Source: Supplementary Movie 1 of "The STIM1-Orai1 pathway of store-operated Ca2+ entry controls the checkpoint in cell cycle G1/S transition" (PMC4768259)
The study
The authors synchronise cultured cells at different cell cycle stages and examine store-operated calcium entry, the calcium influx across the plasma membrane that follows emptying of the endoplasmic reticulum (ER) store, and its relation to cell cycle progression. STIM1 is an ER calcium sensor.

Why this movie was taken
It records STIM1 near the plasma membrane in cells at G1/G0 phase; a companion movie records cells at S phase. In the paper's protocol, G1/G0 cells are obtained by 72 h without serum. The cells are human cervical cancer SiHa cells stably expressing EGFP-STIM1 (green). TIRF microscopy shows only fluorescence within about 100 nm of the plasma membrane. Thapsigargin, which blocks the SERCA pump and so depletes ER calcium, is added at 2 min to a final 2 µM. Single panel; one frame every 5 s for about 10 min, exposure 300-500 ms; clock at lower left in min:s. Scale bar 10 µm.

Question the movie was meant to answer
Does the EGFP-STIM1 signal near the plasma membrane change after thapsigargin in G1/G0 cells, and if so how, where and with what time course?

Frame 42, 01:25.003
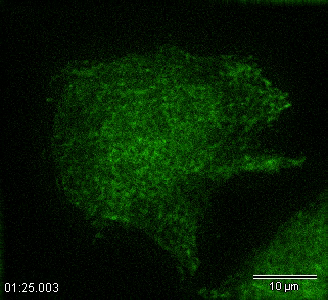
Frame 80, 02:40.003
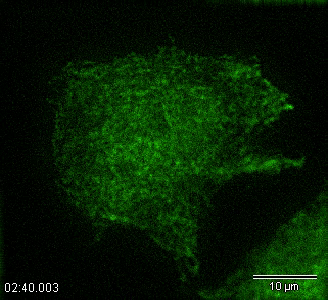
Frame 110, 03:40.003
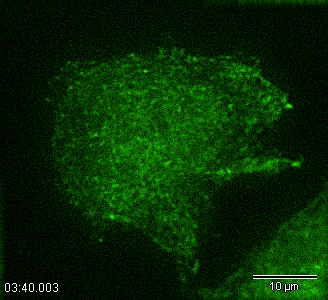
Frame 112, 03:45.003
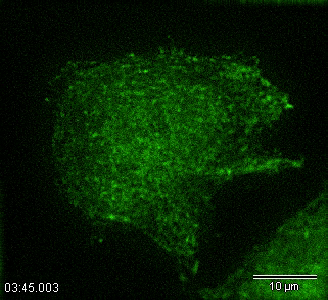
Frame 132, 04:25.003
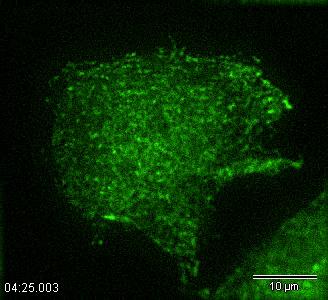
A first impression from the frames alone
A strand returns to the same site before and after thapsigargin and later becomes a V. The notes treat the thin pre-drug strand, the bent strand near 06:00 and the late V as largely separate events. In the close-ups they occupy nearly the same place: a faint oblique strand beside a darker patch is seen at about 00:50-01:05 and again at 02:15-02:40, a strand is back at 06:00 and 07:05-07:25, and a V is present from 07:55 to the end. Freely sliding ER tubules would not be expected to return to one site over nine minutes. Inference: this may be a fixed landmark such as a lasting ER-plasma membrane contact, a tubule on a stable microtubule, or a groove in the lower nuclear envelope lined by STIM1-bearing membrane. If so, thapsigargin makes an existing ER site more visible rather than creating a new one.

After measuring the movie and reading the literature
One lasting strand among many gains an arm
In one cell, a thin STIM1-bearing strand under the cell body does not come and go but stays in place for ten minutes and is later joined by a second arm to make a V; about a third of the lines visible there before the drug last just as well, so the site is not special.

The first reader saw a faint strand under the cell body in scattered frames and proposed that it keeps returning to one fixed site, later becoming a V. I followed this one strand in this one cell.

What counts against a special site comes first. Lines were chosen from the two minutes before thapsigargin and then followed. Thirteen of 41 central lines remain visible in every later time point, and this strand is only one of those that last. An earlier comparison with random positions had made it look exceptional, but random positions seldom lie on a line. No marker and no drug-free movie is available, so neither the anchor nor the effect of the drug can be tested.

The strand itself is real. With the drift of the cell interior removed, it stays within about 0.08 µm in 20 of 20 half-minute windows, and is brighter than both sides at 120 of 120 time points. It therefore does not return; it never leaves. It moves with the cell, which rules out a fixed optical pattern. It lies beside a dark patch that is present in all 12 time blocks, though that patch moves about 2 px more in y than the drift predicts.

The V is the old strand plus one new arm. The arm is absent until about 7:00 and steady from 8:00. Six of 24 strong late lines in the region are new in the second half, so such additions are not rare. The old strand brightens by only about 10%, beginning before the drug. The idea that thapsigargin mainly reveals an existing contact is thus not supported.

In the S-phase cell, no matching strand, gap and V was seen, although 5 of 74 lines there also lasted. One cell per stage, with large puncta in one, allows no conclusion about the cell cycle.

The best reading is an ordinary slow-changing ER tubule or sheet edge, joined later by another branch. That it is ER is inferred from the STIM1 label. A nuclear envelope fold, a stable microtubule or a membrane contact remain untested.

The source paper reports only overall STIM1 trafficking, and its Fig. 3 shows this cell too small to see the strand. Lasting ER tubules are known, as are linear STIM1 structures in fixed SiHa cells and pre-marked STIM1 contacts. What remains is a modest new case of a known kind.

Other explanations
(1) A lasting ER-plasma membrane contact made more visible by thapsigargin (first reader), 0.08. For: permanence in TIRF; small rise in brightness; its ridge change (+0.05) is above the median line (-0.06). Against: the rise is about 10% and starts before the drug; it stays linear and does not become a punctum; the main late change is a new arm. No junction marker.
(2) Groove or fold of the lower nuclear envelope, 0.10. For: smooth central zone, stable dark patch, moves with the interior. Against: about a dozen other lasting lines lie across the whole central region; a fold would not easily add a sharp arm within about a minute. No nuclear marker.
(3) ER tubule held by a stable microtubule: a possible cause inside the best explanation, untested; 0.10 as the specific and separate cause.
(4) Fixed camera or illumination pattern, <0.01: it moves with the drift. 
(5) Noise aligning by chance, <0.01: lines chosen before the drug persist in later, unused frames. 
(6) Different tubules sliding repeatedly through one site, about 0.01: no gap in the kymograph, though replacement within one blurred width cannot be seen.

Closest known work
Nearest, opened in passages: PMC8355327, tracking of established ER tubules that stay connected, with perinuclear ones often actively moved. Same: lasting tubules within a changing network. Differs: other cells, no STIM1, no thapsigargin. Left as new: only that one such line carries STIM1 in TIRF for ten minutes across store depletion in a SiHa cell.
Others opened in passages: PMC8602801, same cell line and construct, linear 'trabecular' STIM1 after thapsigargin, but fixed cells. PMC5823543, GRAMD2a pre-marks contacts later used by STIM1; differs, puncta and another marker. PMC4406124, some STIM1 clusters at rest and new ones after thapsigargin; differs, area coverage. PMC6408583, STIM1 tubules, puncta and rings in TIRF-SIM; differs, contact rearrangement. PMC6933510, stable microtubules change ER shape and calcium entry; differs, fly neurons.
Abstract openings only: PMC5705721, PMC6314542, PMC10977986.

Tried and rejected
Random lines as the only null: too easy, replaced by lines chosen before the drug, which removed the claim that the site is special. Neighbour cell as drift reference with the scale bar inside the box: redone without it. Fixed pattern: rejected. Strong thapsigargin brightening: not found. First automatic right-arm fit: discarded, with output cut; replaced by a fixed line. Site anchored to the substrate: not decided; interior moved 3.25 px, left edge 2.2, neighbour about 1.5. Matching site in Movie 2: not found.

